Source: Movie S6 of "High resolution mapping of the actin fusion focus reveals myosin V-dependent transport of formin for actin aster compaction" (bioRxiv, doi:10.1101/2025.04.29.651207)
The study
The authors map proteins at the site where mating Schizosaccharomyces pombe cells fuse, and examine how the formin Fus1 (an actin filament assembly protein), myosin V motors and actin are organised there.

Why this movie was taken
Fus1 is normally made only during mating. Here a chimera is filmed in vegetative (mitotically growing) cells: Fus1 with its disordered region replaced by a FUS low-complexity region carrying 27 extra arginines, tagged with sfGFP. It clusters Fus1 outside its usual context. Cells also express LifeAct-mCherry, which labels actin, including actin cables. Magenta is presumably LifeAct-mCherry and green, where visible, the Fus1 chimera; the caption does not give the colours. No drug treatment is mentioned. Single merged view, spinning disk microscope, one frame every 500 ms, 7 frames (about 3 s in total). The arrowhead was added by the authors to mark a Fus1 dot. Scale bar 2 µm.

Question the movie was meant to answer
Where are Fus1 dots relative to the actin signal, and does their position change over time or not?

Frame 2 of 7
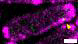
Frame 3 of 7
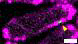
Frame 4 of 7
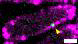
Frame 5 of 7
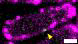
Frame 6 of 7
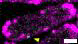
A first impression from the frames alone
A bright actin stretch repeatedly sits where the cluster was one frame earlier. Seen: the bright LifeAct stretch behind the dot in frame 4 lies close to the dot's frame 3 position. In frame 5 it lies close to the dot's frame 4 position, and in frame 6 close to its frame 5 position. In frame 7 the match fails, with only weak signal at the frame 6 position. Inference: the cluster may leave newly nucleated or bundled filaments in its wake, or trail filaments held by their barbed ends. Alternatively, the same actin fragment may follow it more slowly, or the two channels may be offset in time. A formin cluster that writes actin behind it while being carried would be an unusual combination of cargo and track maker. The failure in frame 7 limits the claim.

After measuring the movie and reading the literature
Formin dot passes actin; no trail demonstrated
In a single three-second recording of one formin dot in one cell, bright actin is already ahead of the dot in the first two frames and lies behind it later, so the actin seen in its wake does not show that the dot made it.

First, what could not be tested. The wake claim needs a second dot, a nucleation-dead cluster imaged with LifeAct, bleaching ahead of the dot, and the channel order. None is available: the three other movies opened have no actin channel, and the Methods passages read do not give the order. Everything here is 1 dot in 1 cell over 7 frames.

The movie shows a clustered formin, Fus1, running along the side of a vegetative fission yeast cell. The reader saw bright actin repeatedly where the dot had just been. This is partly there. In frames 4-7 the bright stretch peaks at 13, 18, 27 and 23 px along the path, against previous dot positions of 10.7, 18.4, 27.9 and 45.6. It matches in 3 of 4 frames, loosely in frame 4, whose peak sits at the dot in 2 of 12 measurement settings.

The actin is not only behind. It is ahead of the dot in frames 1 and 2, on both sides in frame 3, and the tracked stretch then falls behind by 5.4, 9.9, 18.6 and 38.2 px. In frame 6 another bright patch is nearer, 6.4 px ahead. Near the dot, actin behind clearly exceeds actin ahead in 2 of 6 frames. Actin rises clearly at 2 of 6 vacated places (+51, +29) and falls by 43 at the last. Permutations give p = 0.076 for frames 4-6. In favour of a trail, all frames give 0.015 and a one-frame lag scores highest, but actin preceding the dot gives 0.05 and the frames are not independent.

The simplest reading is that the dot passes actin already present. That it is one continuous stretch is inferred, and its forward shift in frames 4-6 counts against a static track. Chance alignment among changing cables is the main rival.

Channel delay is a poor main cause. In Movie S4, on another microscope, red trails green by 0.49 ± 0.05 frame for one moving dot. But in Figure S4A, on the spinning disk, red Myo52 appears ahead of green Ypt3 in one vesicle, the wrong direction.

The paper shows this cell in Figure 5C and says foci move along pre-existing cables. It also proposes that Fus1 polymerization may power residual movement, and its Figure 7 draws a carried Fus1 holding its own filament. It reports no trail in the passages read. Formin dots riding cables are known for For3 (PMC2605553), and cargo with both motor and actin assemblers in melanocytes (PMC7359353).

Left as new is a weak coincidence in one dot. The wake reading is not supported; local actin assembly remains possible at about 4%.

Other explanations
1. Changing cables, moving patches or focus with chance alignment (about 17%). For: LifeAct frames change a lot (r 0.74-0.85 between neighbours), features are wide, 3 matches only. Against: two close matches.

2. Filaments already bound to the carried Fus1 and dragged (about 8%). For: forward shift in frames 4-6; the paper's model (Figure 7B inset) draws a carried Fus1 with its own filament. Against: the stretch does not keep pace and is ahead in frames 1-2.

3. Actin newly laid down behind the dot (about 5%). For: 2 of 6 rises; K1112A foci rarely move (Figure 5G), though they also lose Myo52. Against: actin was present first, 1 fall of 43, no match in frame 7.

4. Channel timing as the main cause (about 5%; I lowered this). For: Movie S4, a different microscope, has Myo52 0.49 ± 0.05 frame behind a moving Fus1 dot (1 moving dot). Against: on the spinning disk itself, in the one vesicle of Figure S4A, red Myo52 appears AHEAD of green Ypt3 at 520, 780 and 1040 ms by roughly 0.6-0.8 µm by eye. If S6 used the same order, a delay would put LifeAct ahead, not behind. Myosin leading its vesicle could also explain this. Delay also cannot explain the sign change or a 38 px gap.

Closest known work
Nearest: the source preprint (opened in passages and figures): same dot on a pre-existing cable, and a model of a carried formin bound to actin. Left over: only the unquantified coincidence in 3 of 4 frames of one dot.
PMC2605553 (opened in passages): describes For3 dots leaving cell tips and riding passively on cable flow. Same: formin dots moving with cables in fission yeast. Differs: retrograde flow, endogenous For3.
PMC9671092 (opened in passages): Fus1 in mitotic cells makes active foci that recruit Myo52 and inactive clusters. No trail in the passages read.
PMC7359353 (opened in passages): melanosomes join myosin-Va with SPIRE/FMN1 actin assembly, so cargo plus track maker is known. Differs: animal organelles.
PMC10037683 (opened, search words not matched; abstract read): FMNL2 polymerizes actin at vesicles.
PMC5021521 (abstract only): Spir and myosin V on Rab11 vesicles.

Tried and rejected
Corrected from my first version: I called the -18.6 px peak in frame 6 the nearest, but a peak lies +6.4 px ahead; and I gave channel timing about 40%, before Figure S4A showed the opposite offset on the spinning disk.
Against my reading: lag +1 has the highest mean of all lags; all-frame p = 0.015; two vacated places gain actin; the stretch shifts forward; cyclic shifts give 140 for the true order against 131, 131, 96, 94, 89 and 78.
S5 channel-lag tracks: four of five started on the panel edge, values 0.10 to 0.29, the remaining one -0.20, and the script then stopped; unused. The slow S4 neighbour gave 0.45 ± 0.18.
The dot's high speed was not pursued: Figure S4A shows a vesicle moving about 1 µm between some 260 ms frames by eye.

